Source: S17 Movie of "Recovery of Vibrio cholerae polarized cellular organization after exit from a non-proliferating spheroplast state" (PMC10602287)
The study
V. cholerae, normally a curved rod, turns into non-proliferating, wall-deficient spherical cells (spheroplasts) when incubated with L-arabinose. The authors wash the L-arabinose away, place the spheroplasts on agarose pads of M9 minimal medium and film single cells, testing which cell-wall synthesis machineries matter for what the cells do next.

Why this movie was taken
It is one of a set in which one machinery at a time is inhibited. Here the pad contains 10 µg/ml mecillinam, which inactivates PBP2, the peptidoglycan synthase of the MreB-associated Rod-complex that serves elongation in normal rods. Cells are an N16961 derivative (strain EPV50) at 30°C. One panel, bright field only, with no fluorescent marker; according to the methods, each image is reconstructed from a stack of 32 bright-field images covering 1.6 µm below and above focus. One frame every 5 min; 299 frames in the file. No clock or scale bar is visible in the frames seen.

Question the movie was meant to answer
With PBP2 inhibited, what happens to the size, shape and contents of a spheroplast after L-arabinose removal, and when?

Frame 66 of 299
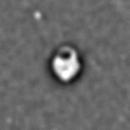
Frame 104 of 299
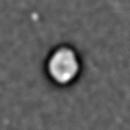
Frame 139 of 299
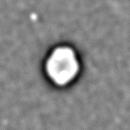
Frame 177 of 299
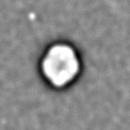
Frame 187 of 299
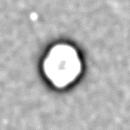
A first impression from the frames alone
The pocket, the lobe and the much later bleb share one site. Seen: the end that folds at frame 60 refills by about frame 103, broadens into a lobe with shoulders, and is where the bleb buds at about frame 203, many hours later. The cell does not visibly rotate relative to the nearby particle. Inference: this region may have lasting weak outer-membrane attachment or lack peptidoglycan, so it folds first and delaminates later. One cell cannot exclude coincidence.

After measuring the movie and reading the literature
Late bleb appears where the pocket had closed
In one wall-deficient cholera cell whose elongation machinery was blocked, a translucent bleb budded about nine hours later from the same end where an earlier pocket had closed, while in four untreated cells the vesicle came out well away from the pocket.

What could not be tested comes first. S16 and S17 carry no periplasm, wall or Pal/Lpp marker, and there is one cell per inhibitor, so neither the bleb's contents nor the reason for its position is shown.

What is seen: in the mecillinam cell, the pocket lies at 82-100 degrees (frames 58-80), fades by about frame 92 and becomes a lobe. A bleb appears at frames 200-202 and sits at 88-92 degrees for its first hour. The outline turns about 4 degrees between frames 40 and 104 and stays within a 3-degree range to frame 240; the particle bearing is steady. So pocket, lobe and bleb share one end in 1 of 1 mecillinam cell. They need not share one point: the mouth was at 117-126 degrees in frames 70-80, though at 84-106 before and after, and the bleb later spreads towards 113 before vanishing at frame 235.

The other movies narrow the meaning. In 4 of 4 untreated cells the vesicle leaves 71-130 degrees from the pocket. In S1 and S3 the red periplasmic signal jumps between consecutive frames, from 293 to 197 and from 37 to 248 degrees; in S2 a red vesicle appears at the top when the pocket had been at the left. In S21 the FtsK focus at 68-74 degrees stands for the vesicle, which I placed by eye. These cells elongate and their rotation was not corrected, so the angles are not tracked membrane positions. In S1 the red crescent also stretched along the flank where the vesicle emerged.

The A22 cell gives mixed support: its late protrusion is 12-21 degrees from the last cleft but 38-53 from the original pocket, has no rotation control, and is never expelled.

Inference: the S17 bleb is probably delayed expulsion of engulfed periplasm, about 9 h after the pocket fades, against 40-65 min in the untreated cells. A weak or bare patch is not a general feature of pocket sites, but remains possible in inhibited cells. Coincidence and simple shape also remain.

The source, the only paper opened, reports engulfment, expulsion and slower engulfment with these drugs. Its Fig 2D shows this same cell but skips the bleb; Figs 1 and 3 show vesicles away from the pocket in untreated cells. What is left as new is the bleb from the pocket end in one cell. Reference 49 was not read. Measuring pocket and vesicle angles with periplasmic mCherry in many mecillinam-treated and untreated cells of one strain would decide it.

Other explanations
1) Lasting weak outer-membrane attachment or missing peptidoglycan at the site (about 0.2). For: co-location in S17, the halo gap after the bleb, S16 cleft. Against: 0 of 4 untreated cells bud at the pocket site, so it is not a general weak point; PBP1a is enriched at the pocket edge in Fig 2B, which speaks against absent synthesis but does not measure wall. Untested directly.
2) Coincidence (about 0.25). A random angle falls within 12 deg of a site 1 time in 15 and within 30 deg 1 time in 6; the tolerance was chosen after looking, and n = 1.
3) Shape alone: the vesicle leaves at whatever end, notch or flank the shape favours (about 0.25). For: vesicles lie in a notch or on a flank in S1, S2, S3 and S16. Against: convex lobe in S17, convex back in S21.
4) Lysis or cytoplasmic leak (<0.05): cell area keeps rising after bleb loss.
5) Drift, rotation or saturation artefact (<0.03 for S17).

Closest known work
PMC10602287 (source) is the only paper opened and the nearest known: it reports engulfment, vesicle expulsion, FtsK at extrusion sites and slower engulfment under A22 or mecillinam. Left as new: in one mecillinam cell a late bleb from the pocket end, against vesicles elsewhere in four untreated cells. Its reference 49 (V. cholerae recovering after wall-targeting antibiotics) was not identified or opened and could hold the same observation. Seen only as search openings: PMC4401780 (V. cholerae spheres under beta-lactams), PMC7991099 (E. coli L-forms), PMC4475382 (vesicles and peptidoglycan dynamics, E. coli nlpI), PMC9858504 (Lpp absent at E. coli constrictions). No hit in checks addressed reuse of the pocket site.

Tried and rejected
Rotation or drift as the cause in S17: rejected. Saturation or repeated frames: rejected. Shared site as a general rule: rejected, 0 of 4 untreated cells. Exact identity of bleb and pocket mouth: not established. Same site in S16 measured from the original pocket: not supported (38-53 deg). Not run: rotation control in S16 and untreated cells, direct vesicle angle in S21 (FtsK focus used; vesicle judged by eye), untreated EPV50. Crashed: checks.

